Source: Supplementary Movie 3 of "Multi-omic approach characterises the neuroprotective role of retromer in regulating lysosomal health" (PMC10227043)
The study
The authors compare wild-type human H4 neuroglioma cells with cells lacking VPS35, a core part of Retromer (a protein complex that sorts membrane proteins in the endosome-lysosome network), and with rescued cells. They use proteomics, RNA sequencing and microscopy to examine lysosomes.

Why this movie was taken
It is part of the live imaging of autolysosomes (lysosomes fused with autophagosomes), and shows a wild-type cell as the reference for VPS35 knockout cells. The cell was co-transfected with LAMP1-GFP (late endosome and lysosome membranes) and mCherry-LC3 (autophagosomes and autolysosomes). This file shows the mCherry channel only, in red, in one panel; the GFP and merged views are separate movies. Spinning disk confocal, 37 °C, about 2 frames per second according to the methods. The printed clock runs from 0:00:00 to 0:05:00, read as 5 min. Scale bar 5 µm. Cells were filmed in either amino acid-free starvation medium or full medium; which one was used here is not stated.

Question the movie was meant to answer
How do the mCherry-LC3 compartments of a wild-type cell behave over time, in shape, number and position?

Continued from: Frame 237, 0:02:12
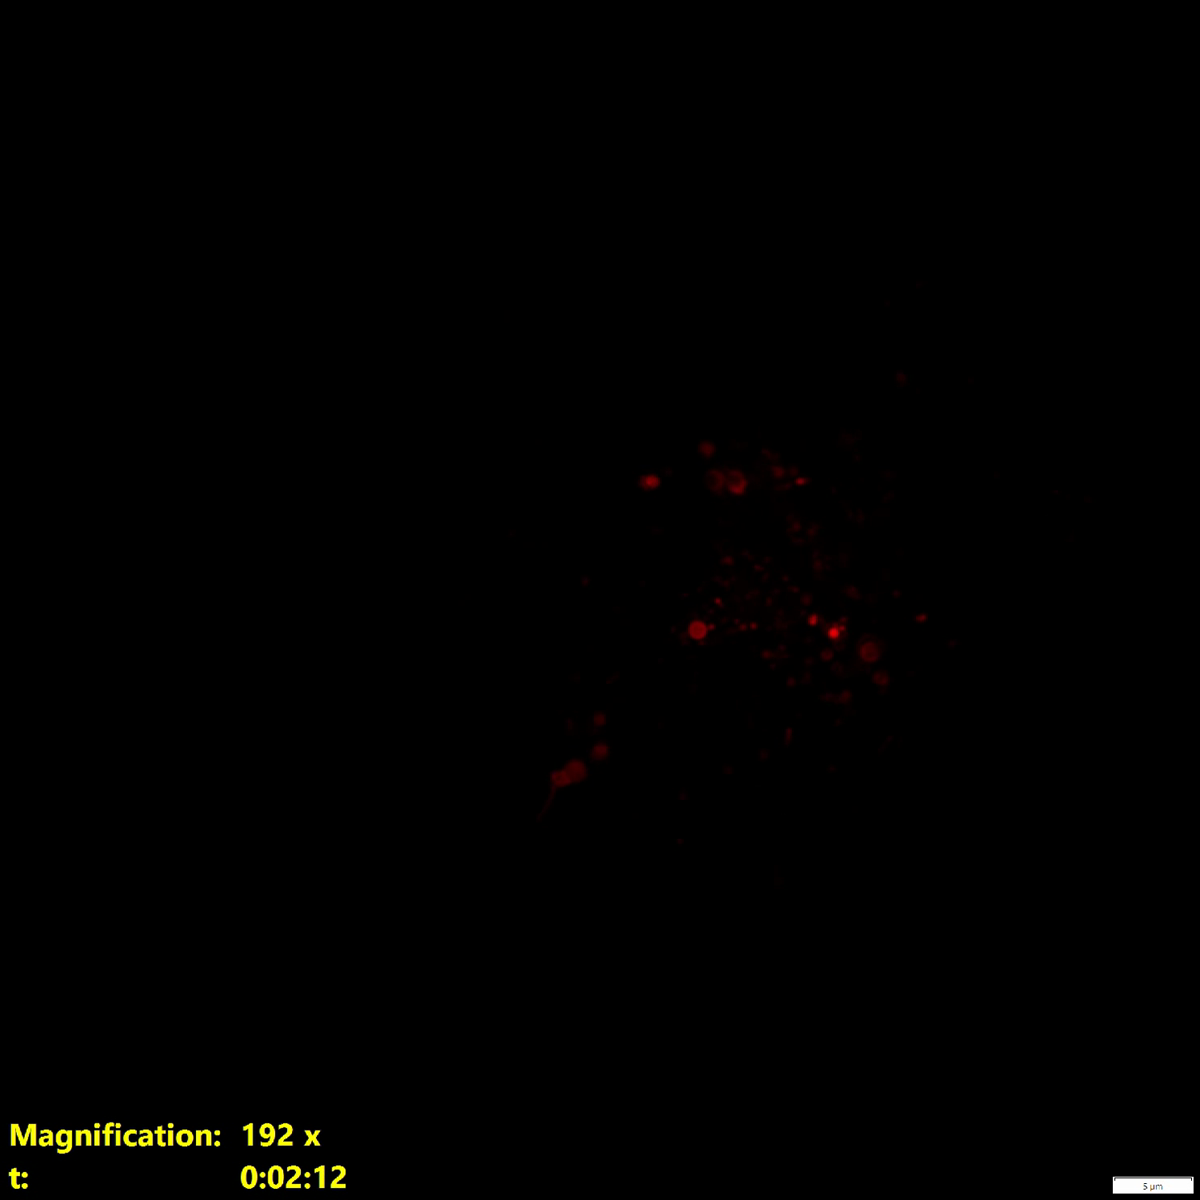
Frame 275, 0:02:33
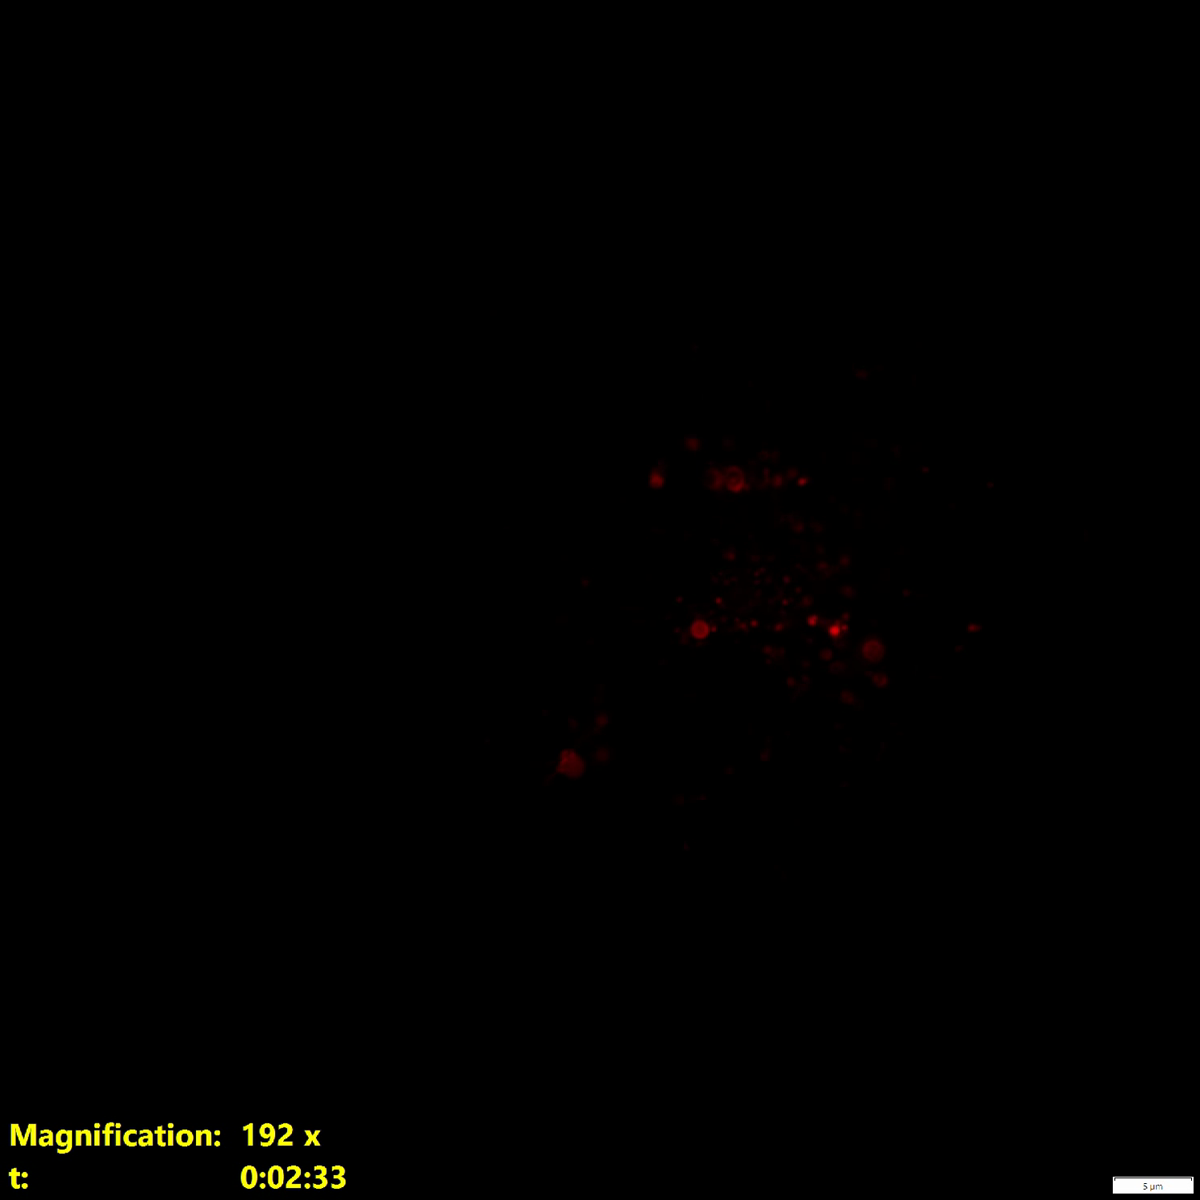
The cell finishes withdrawing the first tubule of the pointed autolysosome and then starts one on the other side. The remaining process shortens to a stub within about 3 s and swings sideways by 2:19; its two lobes merge into one compact, uneven body by 2:33, with a short stub left outward. From about 2:24 a new tubule leaves the side facing the cluster. In LAMP1 it reaches about 2.7 µm by 2:33, and in mCherry it is a weak streak toward a neighbouring body. A switch from outward to inward pull, probably from kinesin to dynein, would explain the change of side; both ends are now tubulated at once. The body has been drawn roughly 0.8 µm toward the cluster side since 2:10. No scission is visible.

On the cluster's opposite flank, the punctum continues outward by about 1 µm, stalls from 2:15 to 2:26, then covers roughly 2 µm in 7 s, as expected for intermittent kinesin transport. The restless outer pair barely travels, but its long axis swings round by 2:33. The paired bodies above still show separate outlines, one distinctly rimmed, without clear fusion.

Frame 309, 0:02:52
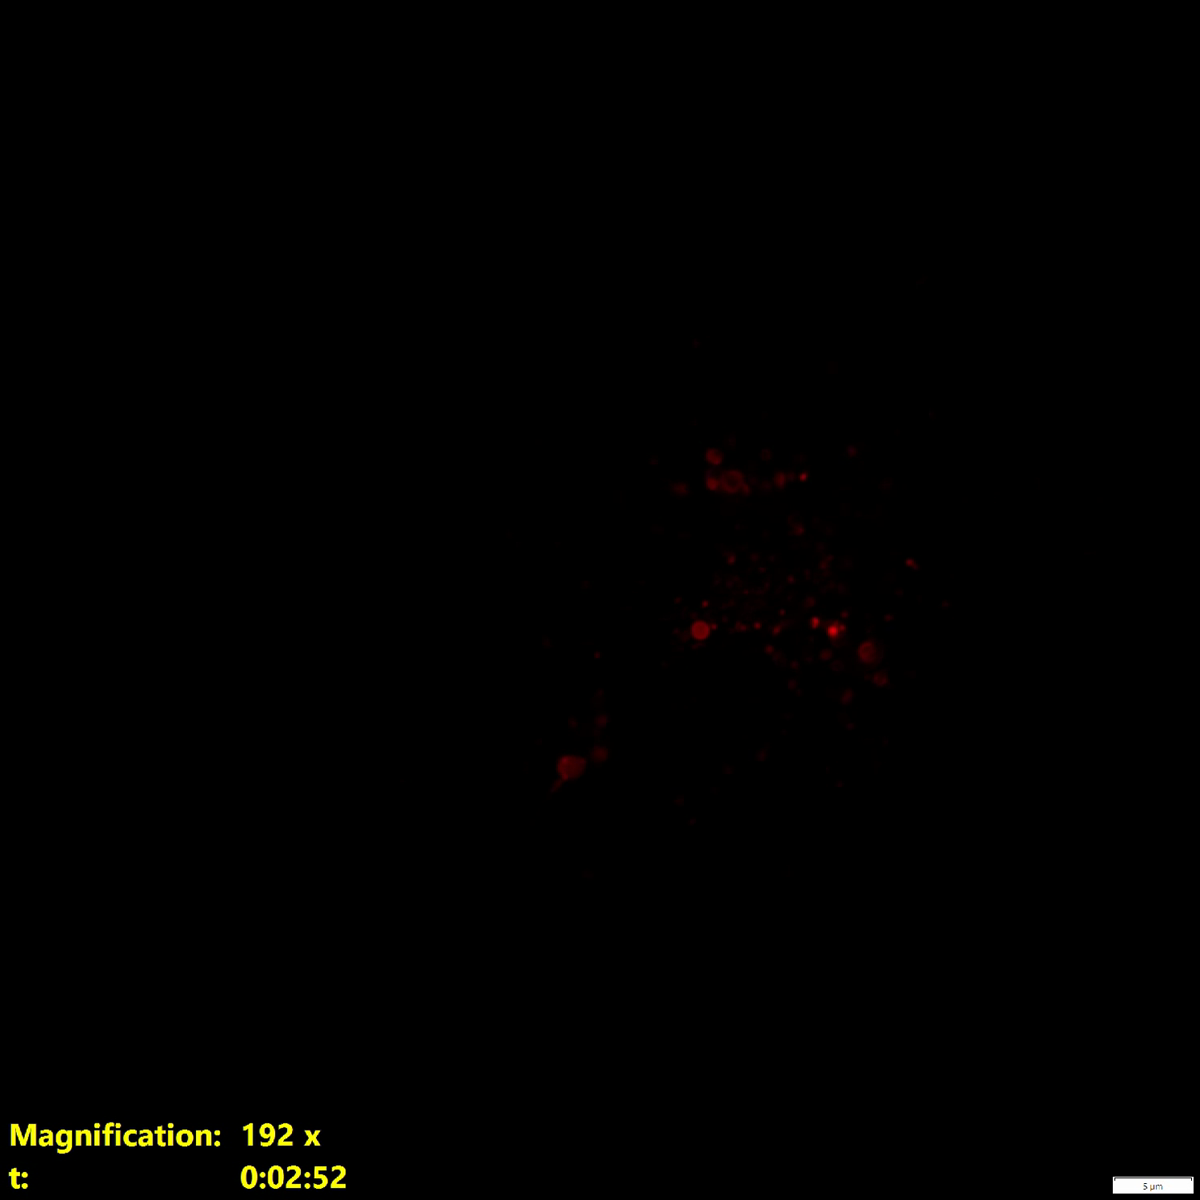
The cell pulls the pointed autolysosome from two sides and then lets one side go. The tubule facing the cluster lengthens to more than 4 µm in LAMP1 by 2:44, a weak streak past the neighbours in mCherry, and is gone by 2:49. On the far side the stub regrows at the same time, from under 2 µm to about 4 µm by 2:51; mCherry shows its nearer 2 µm. Having crept toward the cluster until 2:48, the body shifts about 0.5 µm outward as the inward tubule disappears, as expected when one of two opposing pulls is lost. With repeated extension and withdrawal and no visible scission, this looks more like probing than completed membrane export.

The opposite-flank punctum shows the clearest bidirectional transport so far. It runs about 3 µm farther out by 2:37, stays there until 2:44, then travels roughly 7 µm inward at a steady 0.8 µm/s, consistent with dynein taking over from kinesin.

The restless outer pair moves about 1.6 µm toward the paired bodies and dims in both mCherry and LAMP1, as loss of focus would do. A body above them also closes in, mostly after 2:43. The different timing suggests separate pulls; fusion is not visible.

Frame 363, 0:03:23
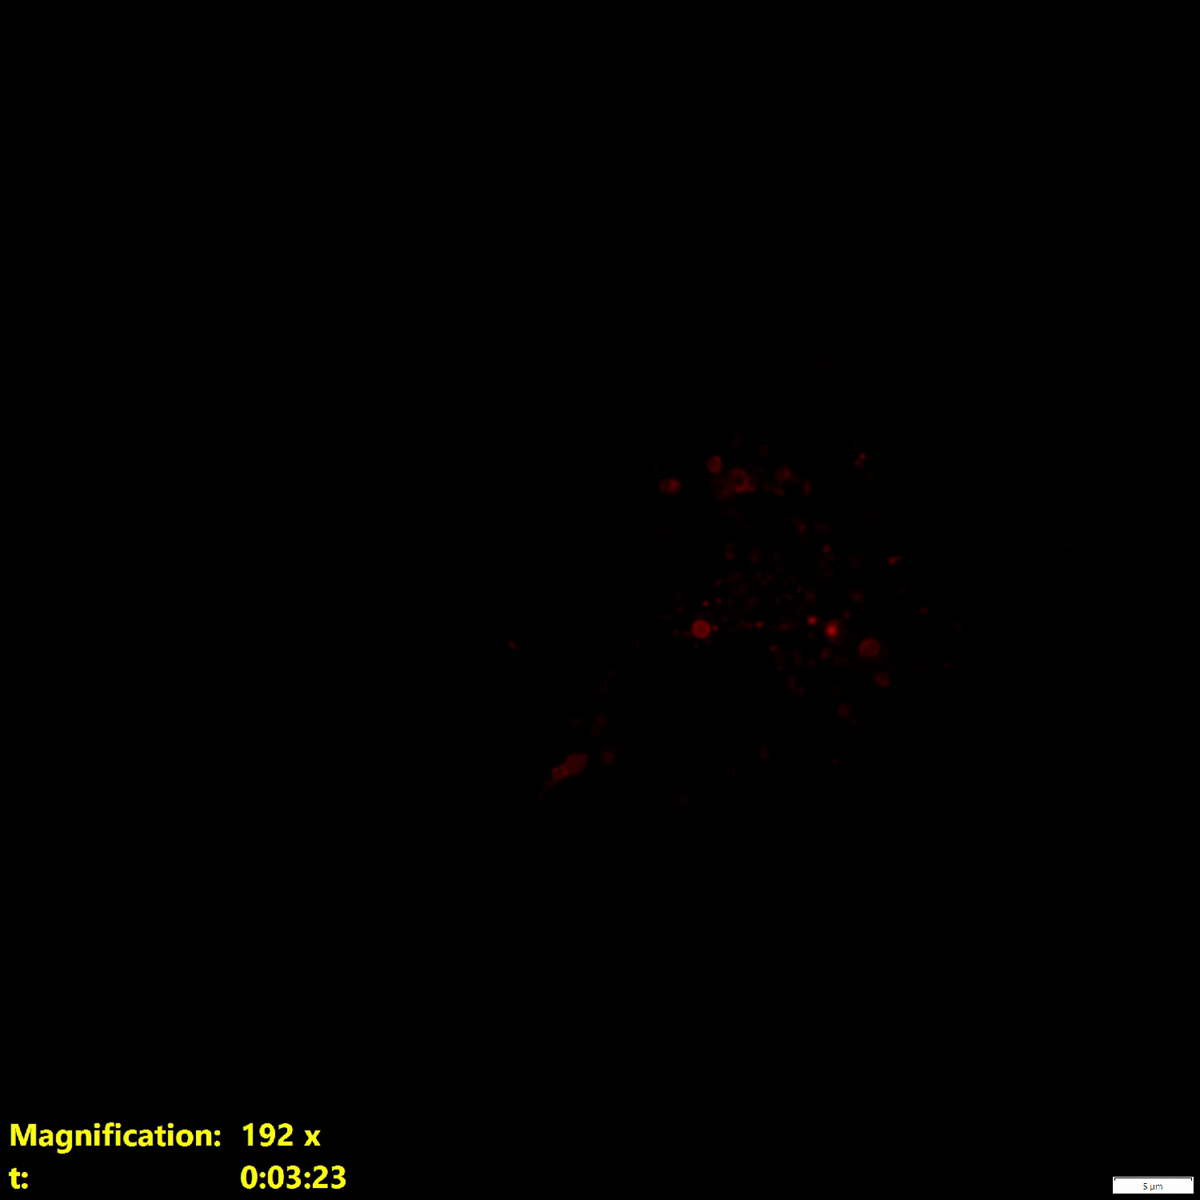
The cell keeps the outward tubule of the pointed autolysosome in place and then reels it in. In LAMP1 it stays 4–5 µm long until about 3:18, while mCherry in it fades to a thin, broken line, and the body settles another 0.3 µm outward by 2:55 after the loss of its inward tubule. A short second prong beside its root comes and goes around 3:03–3:08. Between 3:18 and 3:22 the long tubule shortens to about 2 µm, and mCherry-LC3 fills what is left: the whole body becomes spindle-shaped with a thick, bright tail. As in the earlier retraction, the tubule brightens when it shortens, probably because membrane and lumen pool in a wider stump. No scission is visible.

The opposite-flank punctum, probably the one that made the long inward run, advances another 2 µm by 3:02, slips back nearly 1 µm by 3:13, then stalls. On the other side, a punctum reaches the far periphery by 2:57 and mostly stays there; its exact starting point is uncertain.

The restless outer pair creeps about 0.7 µm outward and brightens again by 3:23, supporting the idea that its dimming was loss of focus. Its larger neighbours remain distinct, one clearly rimmed, without visible fusion.

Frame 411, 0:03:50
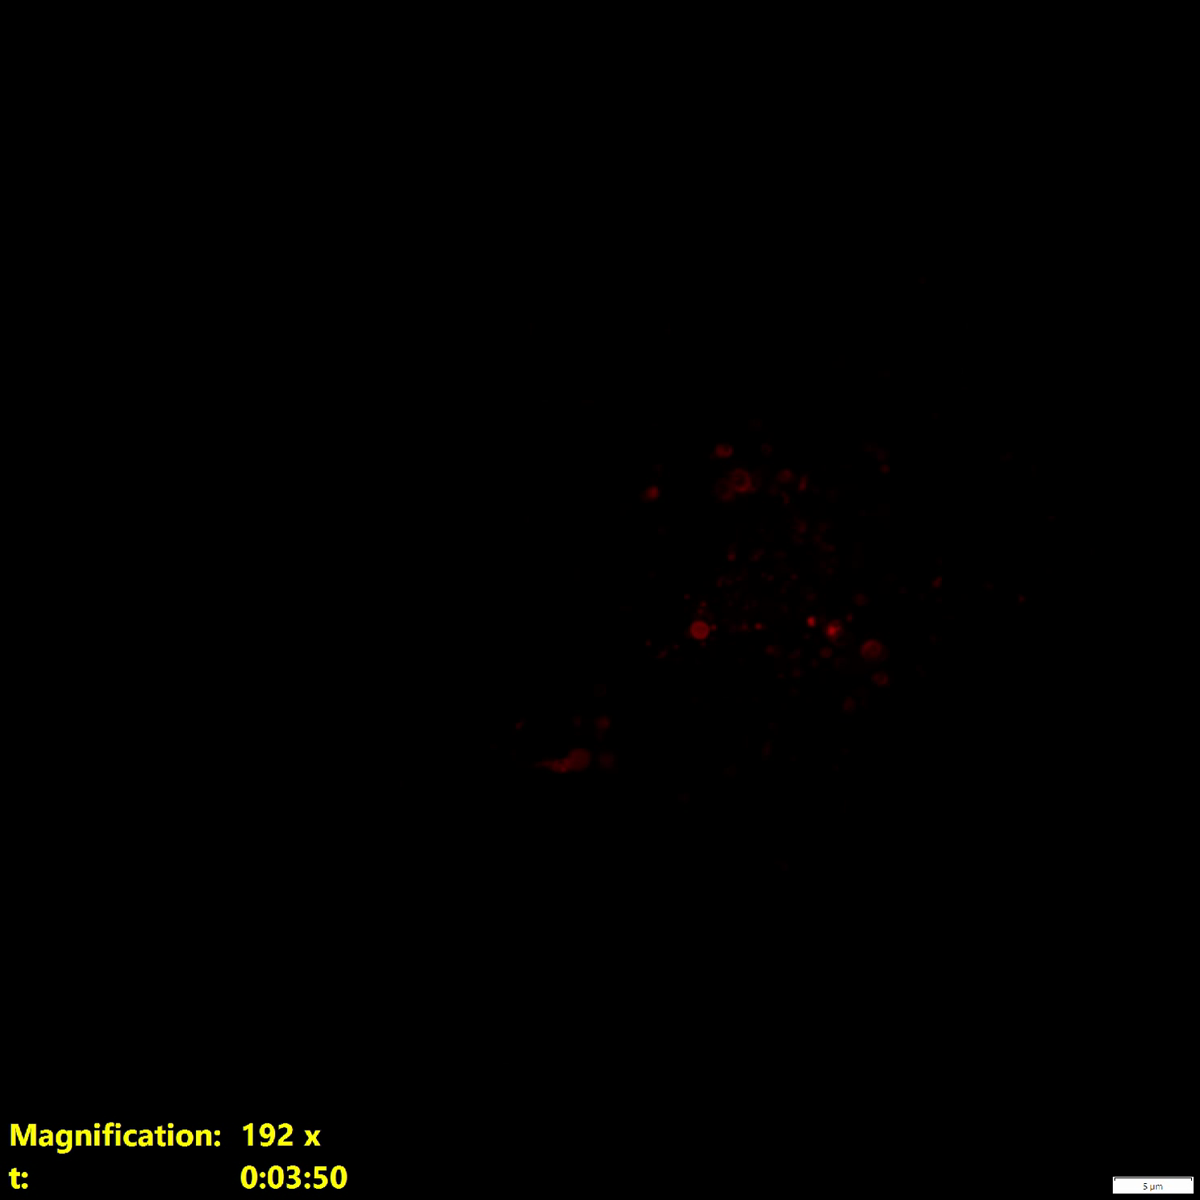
The cell keeps the pointed autolysosome under pull but redirects it. The tail holds about 2 µm until roughly 3:33, collapses to a short, forked stub by 3:37, and from 3:41 a new process of roughly 1.5 µm grows from the same end, now swung some 45° from the last one. A body that barely moves while its process changes direction suggests that motors let go and re-engage, perhaps on a different microtubule. The outer lobe stays attached, with no visible scission.

A peripheral punctum, nearly still until about 3:32, then appears to run 3.5 µm at roughly 0.8 µm/s, slows, and stops by 3:41 near the pointed compartment. Its path skirts the cluster, so its motor can't be inferred from direction. The opposite-flank punctum steps about 3 µm outward with a pause from 3:32 to 3:41, probably by kinesin.

The restless outer pair drifts about 1 µm farther out, mostly after 3:32, and the body beside the rimmed one also edges away. That separation supports earlier contact without fusion. Other large compartments remain anchored.

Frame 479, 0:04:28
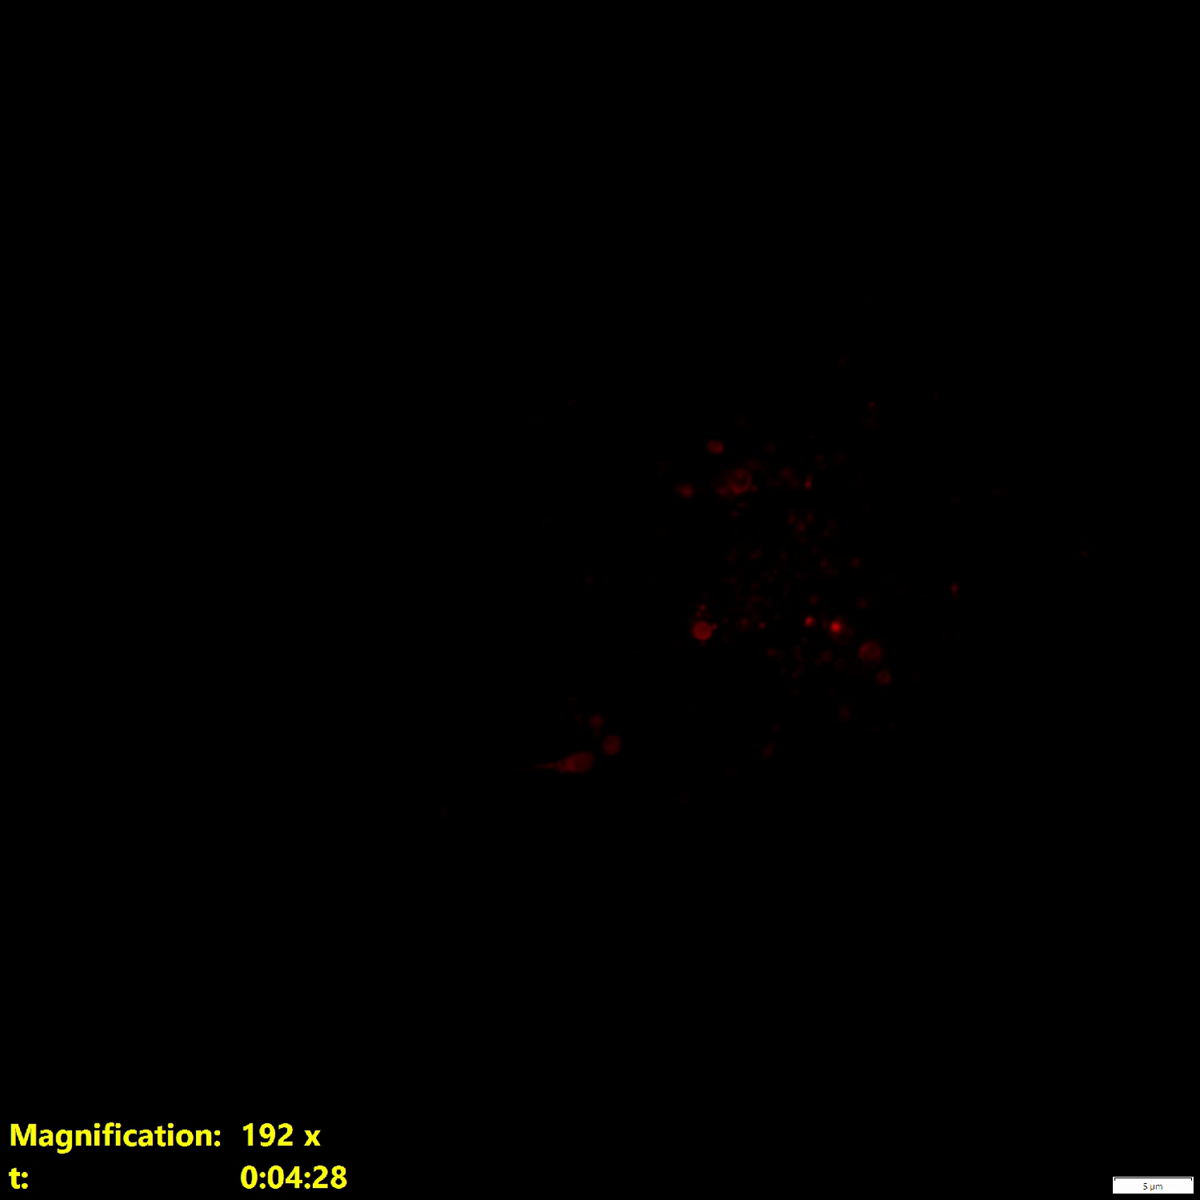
The cell keeps pulling the pointed autolysosome steadily in its new direction: the process neither collapses nor swings round, as it had done since the first long tubule was lost. The outer lobe narrows into the tail, which becomes a thin tubule of about 2 µm by 4:15, shortens slightly by 4:21 and is extended again at 4:28. This continuity favours the lobe being part of the compartment rather than a docked neighbour. Motors along one microtubule probably balance membrane tension. Retraction explains the shortening best, but loss of a dim tip can't be excluded. A neighbouring body moves about 1 µm toward another beside it without fusing.

The restless outer pair reverses again, covering roughly 1.6 µm toward the rimmed body within 6 s, then creeping closer; they remain distinct. The opposite-flank punctum moves about 1.7 µm inward between 4:02 and 4:09, pauses until 4:15, then runs about 2.5 µm outward, fitting alternating dynein and kinesin. Most large compartments stay anchored.

